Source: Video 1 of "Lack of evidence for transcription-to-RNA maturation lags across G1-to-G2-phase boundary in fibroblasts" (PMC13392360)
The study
The authors put the FUCCI4 fluorescent cell-cycle reporters into BJ-5ta cells, an hTERT-immortalized, non-transformed human foreskin fibroblast line (the result is called BJ-Fucci). They use the reporters to sort cycling cells by phase without arresting them, and compare nascent and mature RNA between phases.

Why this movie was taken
To check the reporters in living, untreated cells. The design, from earlier work, is: mKO2-Cdt1(30-120) marks G1; mTurquoise2-SLBP(18-126) marks G1 and S; Clover-Geminin(1-110) marks S and G2; mMaroon1-histone H1 marks chromatin. The movie is one field, apparently a merge of fluorescence over bright field. The paper does not state which display colour is which reporter; green is probably Clover and red probably mKO2, while mixed hues or white suggest overlapping signals. Confocal microscope, 20× objective, 37°C and 5% CO2, one frame every 15 min for 48 h. No clock or scale bar is visible in the first and last frames.

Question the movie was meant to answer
How do the nuclear reporter signals in individual cells change over time and in relation to cell division?

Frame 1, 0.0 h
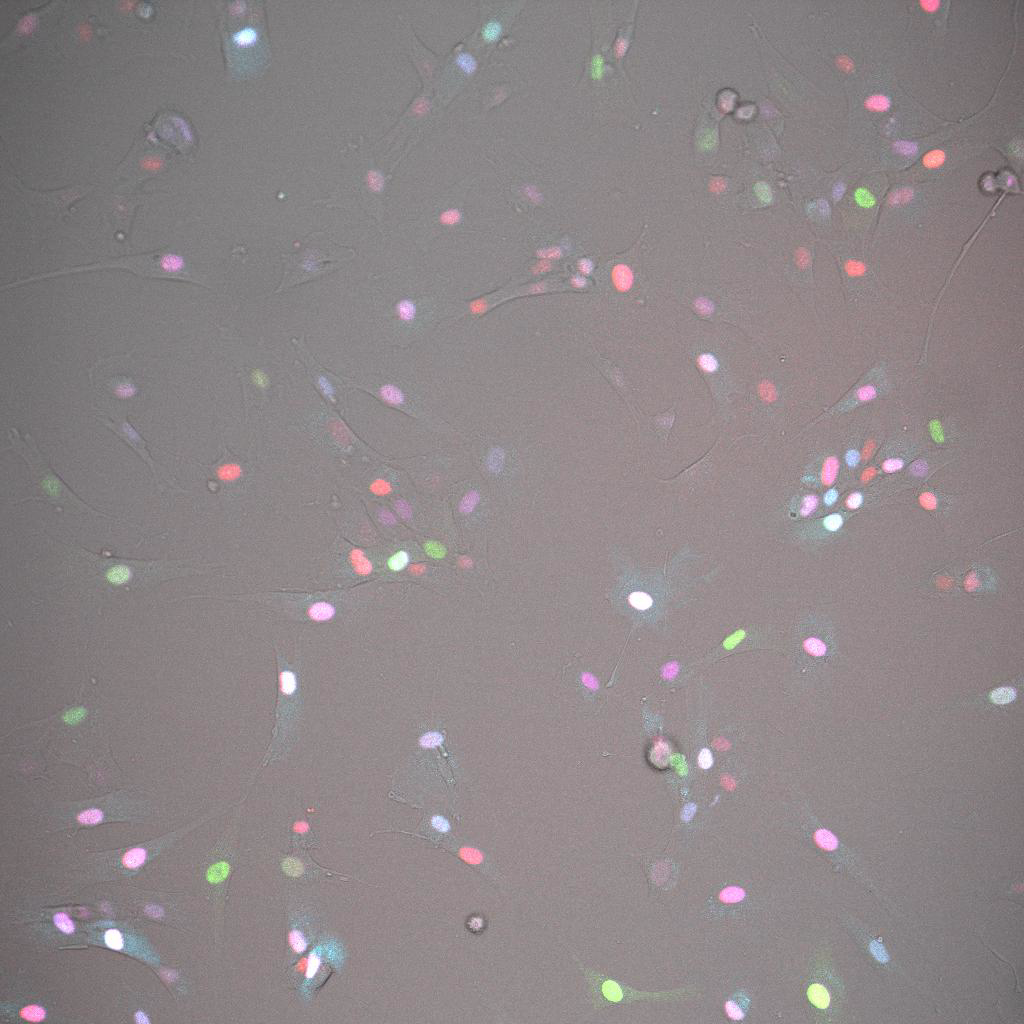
These are immortalized human fibroblasts, spread thinly and crawling on their substrate, and each nucleus carries a readout of its cell-cycle position based on protein destruction. In other work, SCF-Skp2 removes the Cdt1 fragment as cells enter S phase, while APC/C-Cdh1 keeps the Geminin fragment low from late mitosis through G1. The SLBP fragment is degraded as S phase ends, and histone H1 marks chromatin throughout. G1 should therefore show Cdt1 with SLBP, S phase SLBP with Geminin, and G2 Geminin without SLBP. The movie tests whether single cells pass through these states in order and reset at division.

The population is asynchronous, as expected without arrest: even touching neighbours carry different reporter mixtures. Most nuclei look dominated by signals other than Geminin, probably Cdt1 and H1 with varying SLBP, which suits a large G1 fraction. A minority are dominated by probable Clover-Geminin, suggesting S or G2, and a few very bright nuclei combine several signals. Brightness also varies widely, so expression level probably differs between cells, and one frame cannot separate that from phase. Faint cytoplasmic haze around some bright nuclei suggests incomplete nuclear confinement of a reporter. A few rounded cells could be mitotic or dying; later frames must decide.

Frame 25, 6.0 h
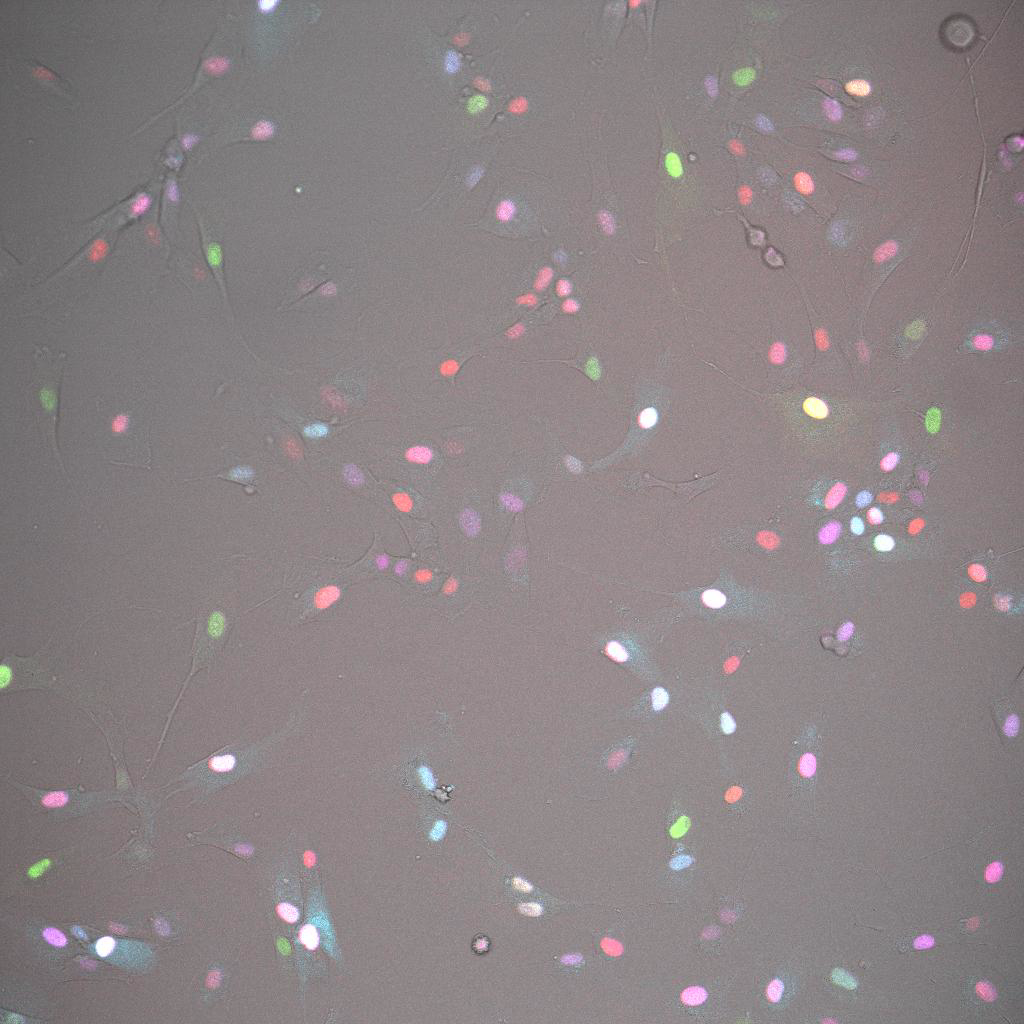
Several cells pass through mitosis in this interval, and Geminin behaves as an APC/C substrate should. Below the bright star-shaped fibroblast, a Geminin-positive nucleus stays compact until 4.5 h. Geminin fills the whole cell by 4.8 h, as nuclear envelope breakdown would release it, persists while the cell rounds at 5.0-5.2 h, and is absent from the doublet that replaces it at 5.5 h. Loss within about 15 min fits destruction better than dilution.

In the central cluster, one nucleus passes two switches. Its probable SLBP falls by more than half over about 3 h while Geminin stays high, as expected when S phase ends, and Geminin floods its cell at 5.2 h. A Geminin-positive neighbour floods in the same frame. At 5.5 h the first cell holds a bar of probable H1, likely a metaphase plate, still surrounded by Geminin; by 6 h small nuclei with H1 alone lie there.

A probable Cdt1-dominated nucleus gains Geminin from 3 h, suggesting S-phase entry before Cdt1 is cleared. Two neighbouring nuclei, perhaps sisters, shift toward a probable SLBP-rich mixture, consistent with Cdt1 loss.

Two rounded pairs near the upper right flatten within the first half hour, so they were probably finishing division, while an isolated body stays round throughout and is probably dead or detached.

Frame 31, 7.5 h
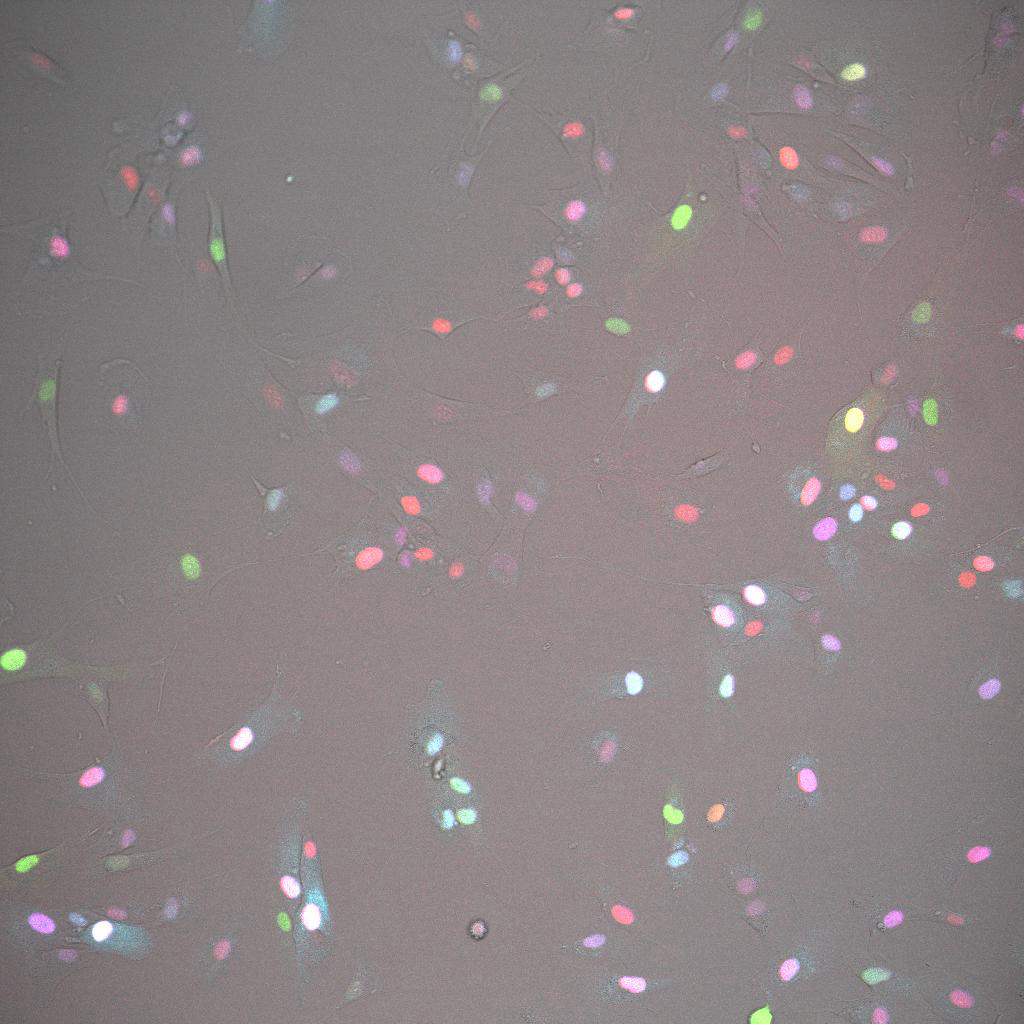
Two nuclei low in the field appear to enter S phase in step. At 6 h both carry a mixed signal that includes probable Cdt1. That component fades by about 6.5 h while probable Geminin rises, leaving a Geminin-rich blend with probable SLBP. Cdt1 destruction as APC/C-Cdh1 switches off would explain this. The two nuclei travel together inside what looks like one cell body with shared processes, so this may be a binucleate cell whose common cytoplasm sets one time for both, rather than a pair of sisters. Another nucleus, near the upper edge, moves more gradually from a Cdt1-weighted overlap toward Geminin, so the speed of this handover varies between cells.

The Geminin-free daughters below the star-shaped fibroblast, beside a bright nucleus, respread slowly and by 7 h are thin cells with only weak nuclear signal, probably H1. A different doublet at upper right flattens within about 15 min. Reporters probably need time to reaccumulate after division. A round cell near the upper right corner becomes two at 6.2 h, probably cytokinesis. One bright nucleus keeps both probable Cdt1 and Geminin throughout, so their overlap is not always brief.

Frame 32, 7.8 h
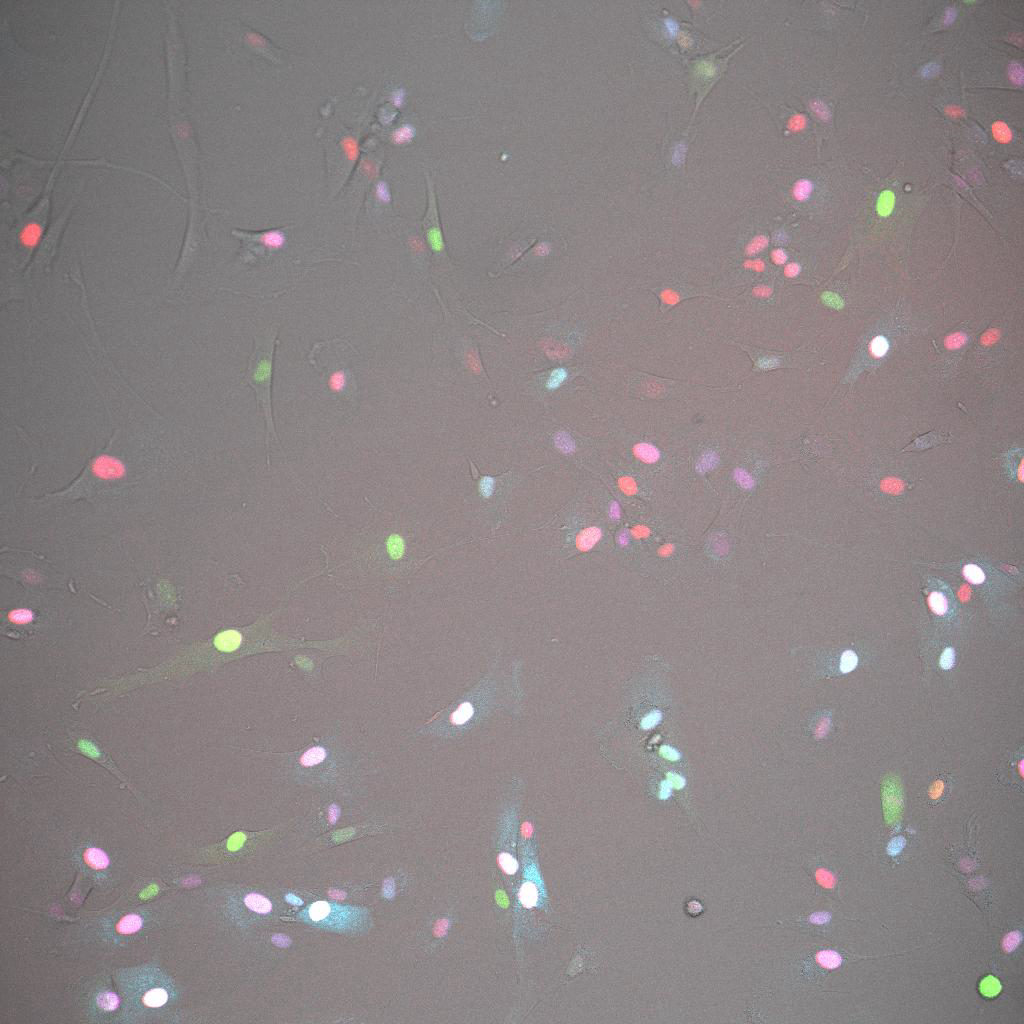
A Geminin-high fibroblast enters mitosis. At 7.5 h its Geminin sat mainly in a compact, lobed nucleus beside a probable SLBP-rich neighbour. One frame later it fills a broad, elongated part of the cell with no nuclear edge, as expected when the nuclear envelope breaks down. Release within 15 min while the signal remains strong suggests APC/C has not yet destroyed Geminin, so the cell is probably in prometaphase or metaphase, not yet fully rounded. Near the upper edge, a star-shaped cell also shows Geminin spreading from its nucleus into the cell body, possibly the same step.

A Geminin-filled cell low in the field is now clearly round and is probably mitotic, though it was cut off by the frame edge before. No new daughters are identifiable.

The whole field shifted between frames, so the shared displacement is not migration, and cells at one side are newly in view. Most trackable nuclei keep their reporter mixture, consistent with slower interphase transitions.

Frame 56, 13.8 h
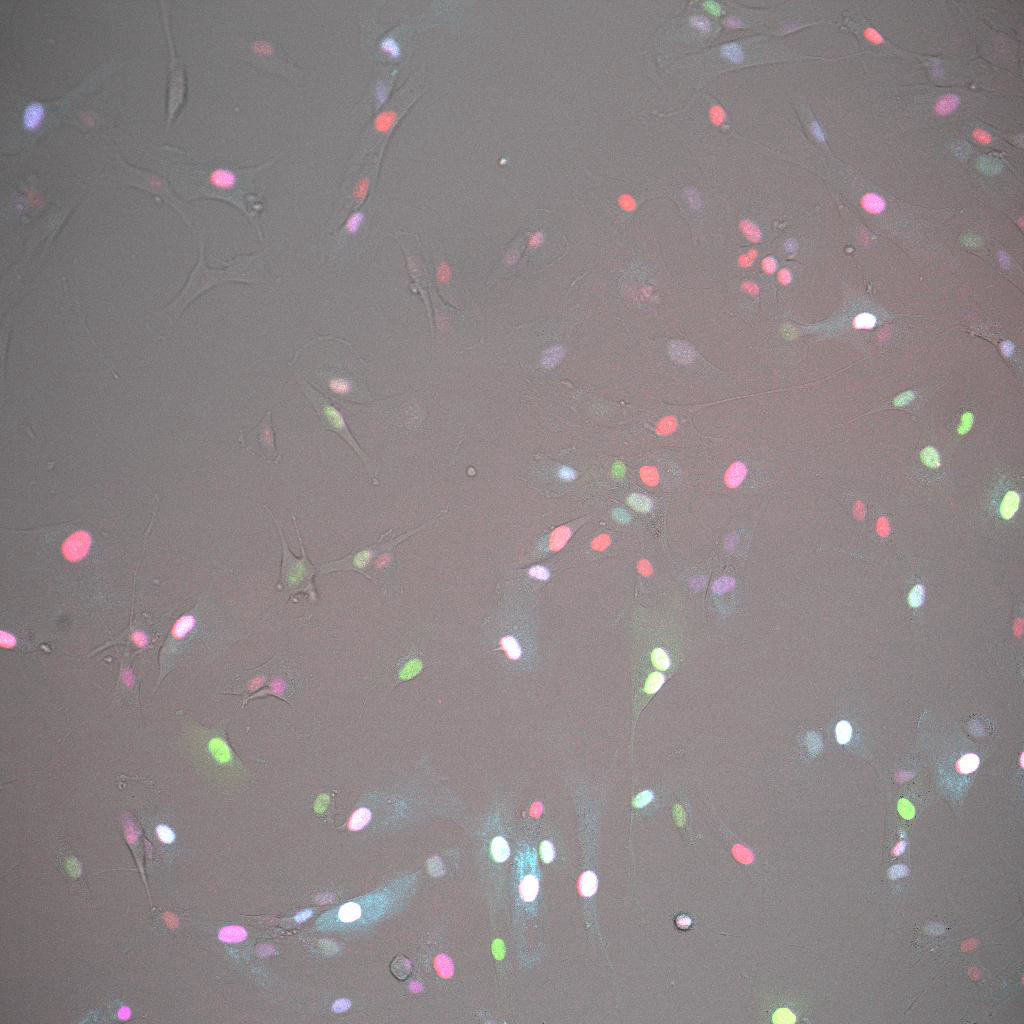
Single cells now link both halves of the cycle: Geminin accumulates as Cdt1 disappears, and is destroyed at division. Next to the Geminin-filled mitotic cell of 7.8 h, a probable Cdt1-dominated nucleus is mixed by about 8.8 h and Geminin-dominated by about 9.8 h, then brightens. A nucleus at the right edge makes the same handover over roughly 4-5 h. Cdt1 destruction with loss of APC/C-Cdh1 activity would explain this order. The first shows little obvious SLBP, so its S and G2 are hard to separate.

That mitotic cell shows a bar of probable H1 inside its Geminin at 8.0 h, is two bodies with fading Geminin at 8.2 h and leaves two dim Geminin-free nuclei by 8.5 h. In the upper right, Geminin fills another cell at 10.8 h, stays through rounding to 11.5 h, and is gone from a doublet at 11.8 h.

The two nuclei that probably entered S phase together near 6.5 h lose SLBP together between about 11.8 and 13.8 h, suggesting a late S-to-G2 passage. They now clearly lie in one cell body with a single long process, so this is probably a binucleate cell. The tight upper-right cluster stays largely Cdt1-dominated, consistent with long G1 or quiescence.

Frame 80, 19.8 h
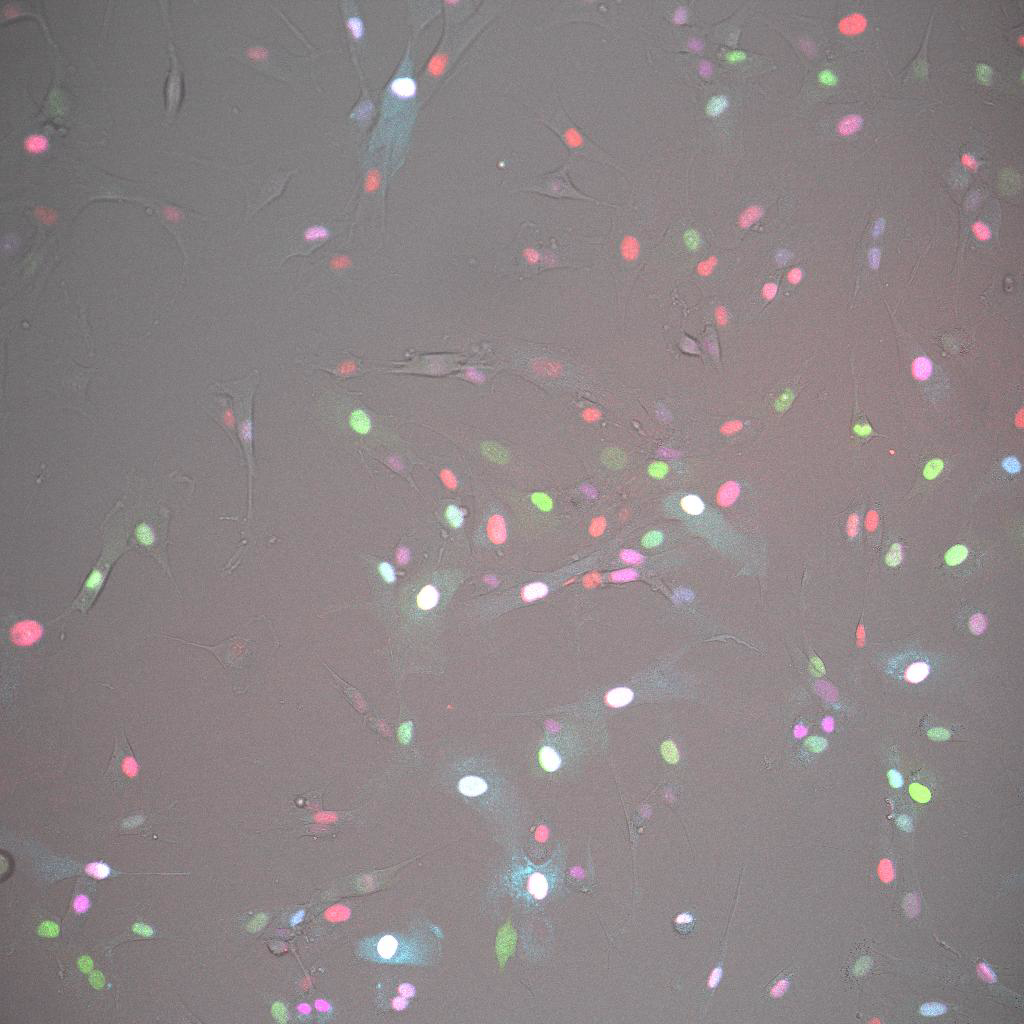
Cells run through both switches again, and one central nucleus shows the G1/S handover especially well. It is probably Cdt1-dominated at first; Geminin climbs steadily from about 15.8 h while Cdt1 stays high until 18.2 h, and Cdt1 then falls by more than half between 18.5 and 19.2 h, leaving a Geminin-dominated nucleus. Cdt1 destruction thus lags the first Geminin build-up by 2-3 h but is quick once visible. A lower-left pair makes a similar change around 16.5-18 h.

The binucleate cell reaches mitosis as one unit. Geminin escapes both nuclei into a single cell at 15.2-15.5 h. The cell stays round and Geminin-filled until 17.2 h, long for this field, and divides at 17.5 h into two Geminin-free daughters that keep strong probable H1. Shared cytoplasm would explain why its nuclei changed together.

Several cells on the left divide around 14-16.8 h, and a low spindle-shaped fibroblast now has Geminin throughout, probably entering mitosis.

On the right, an H1-rich nucleus loses probable SLBP by 17.5 h; only faint Geminin surrounds its chromatin at 18.2-18.5 h before it divides near 18.8 h. Reporter expression is probably unequal, so weak Geminin does not prove G1.

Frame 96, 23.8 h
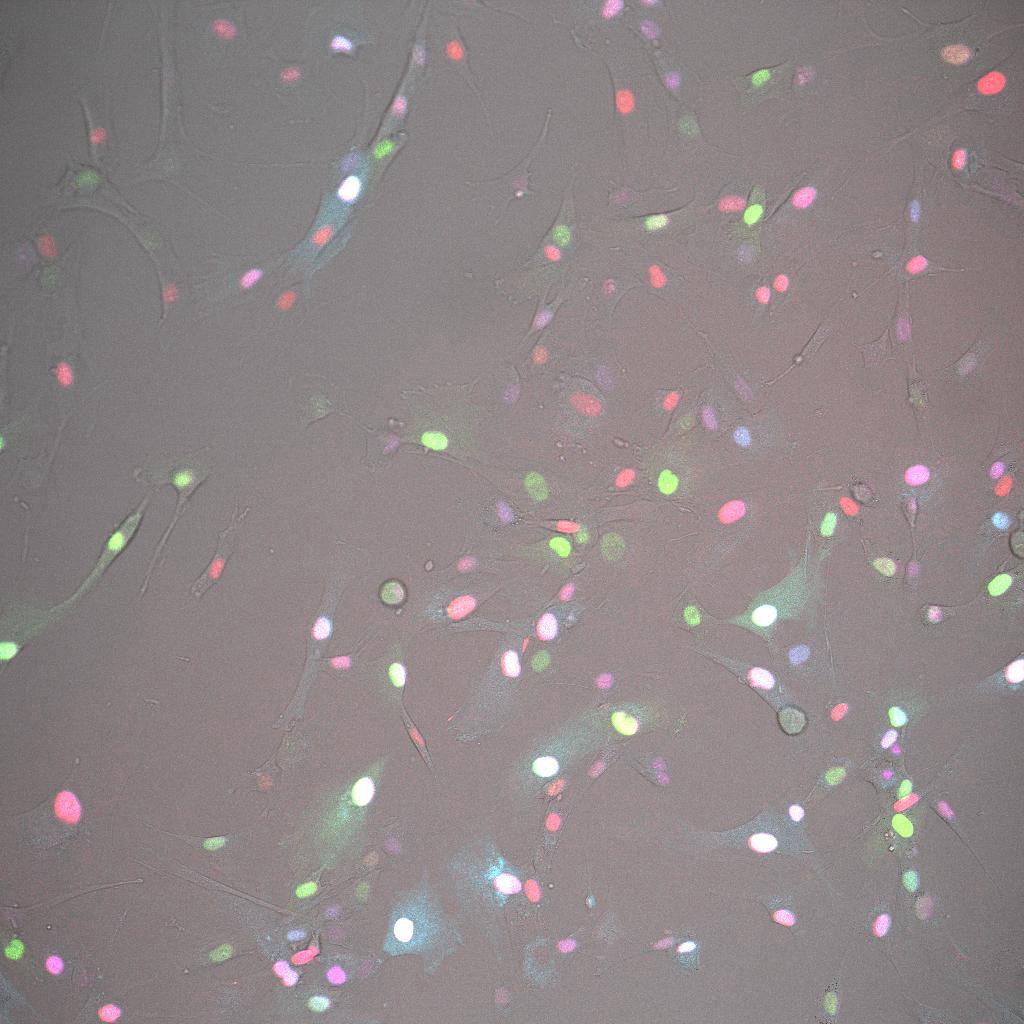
A Geminin-positive fibroblast now goes through mitosis with its steps well resolved. At 21.0 h Geminin spreads through the cell around a central, probably H1-marked chromatin mass, so the nuclear envelope has opened. From 21.2 to 21.5 h the chromatin forms a bar, a likely metaphase plate, inside a rounding cell that still holds Geminin, and some remains at 21.8 h. At 22.0 h there is a doublet without it. The daughters flatten from 22.5 h with Geminin-free nuclei that keep the probable H1 signal. Loss within about 15 min, only as the chromosomes separate, argues for APC/C-driven destruction released by the spindle checkpoint rather than leakage or dilution. Two other formerly Geminin-positive cells round up by 23.8 h.

The late S-to-G2 switch also shows clearly. A very bright overlap nucleus near the first cell turns Geminin-weighted between about 21.2 and 23.5 h, as its cytoplasmic haze changes similarly, consistent with SLBP destruction. An equally bright neighbour keeps its mixture, so this is not bleaching. One of the rounded cells apparently lost SLBP around 21.8-22.5 h, suggesting a short G2, although fading cannot time S-phase exit exactly. The left-hand Geminin-positive pair remains in interphase.

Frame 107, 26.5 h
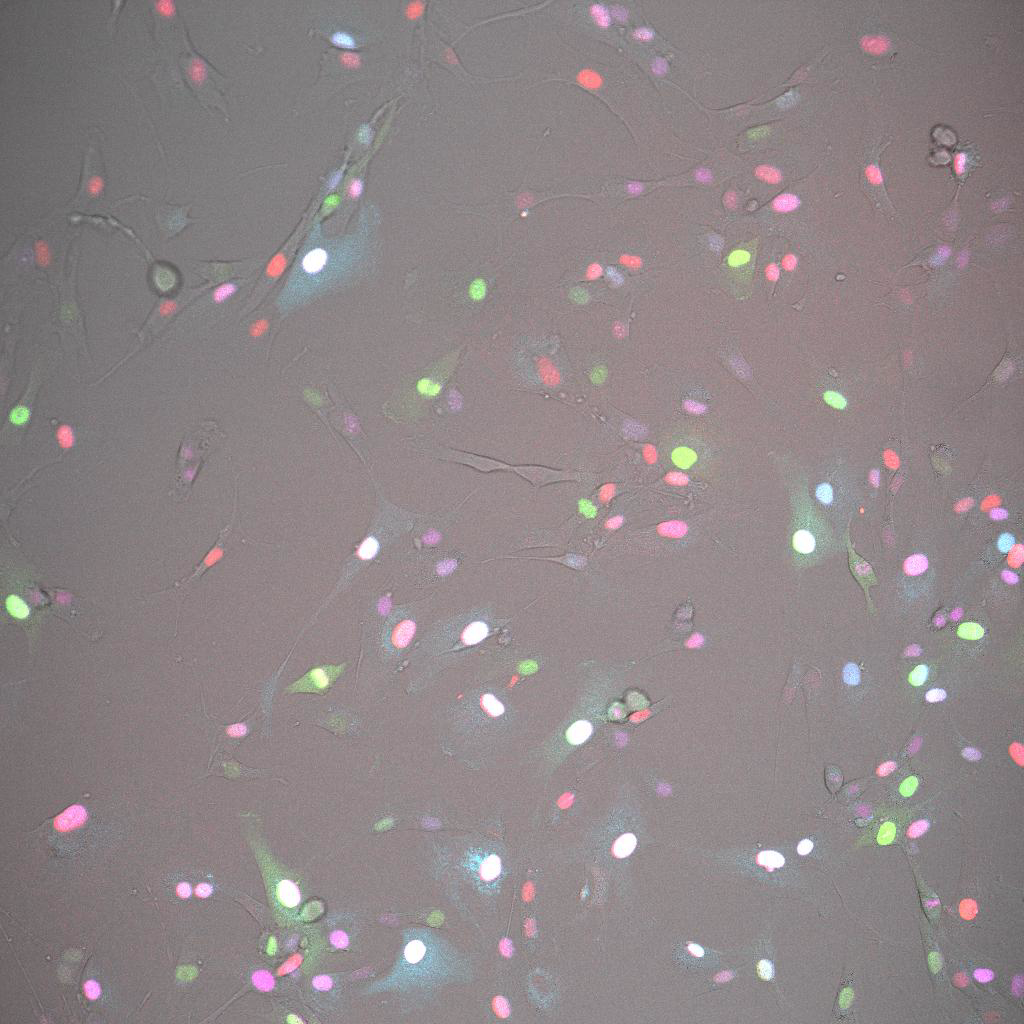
A burst of mitoses lets one cell be timed from SLBP loss to division. The very bright nucleus that turned Geminin-weighted by 23.5 h, beside the brighter overlap nucleus, stays compact until 25.5 h. Geminin fills its cell by 25.8 h and is still there at 26.2 h, and by 26.5 h a rounded doublet has lost most of it. If that earlier shift was SLBP destruction, with its midpoint near 22 h, G2 lasted roughly 3-4 h, whereas APC/C cleared Geminin within about 15 min.

Nearby, a dimmer Geminin-positive cell follows the same course: nuclear at 25.0 h, round and filled at 25.2 h, a Geminin-poor doublet at 25.8 h. Starting brightness therefore does not alter the sequence. The left-hand pair, still in interphase at 23.8 h, also divides. Geminin fills one cell at 24.0 h and the other at 24.8 h, and each loses it about an hour later, so their timing is only loosely matched.

At 26.5 h, more than one spindle-shaped cell holds Geminin throughout around condensed, probably H1-marked chromatin, suggesting early mitosis. Most Cdt1-dominated nuclei keep their state.

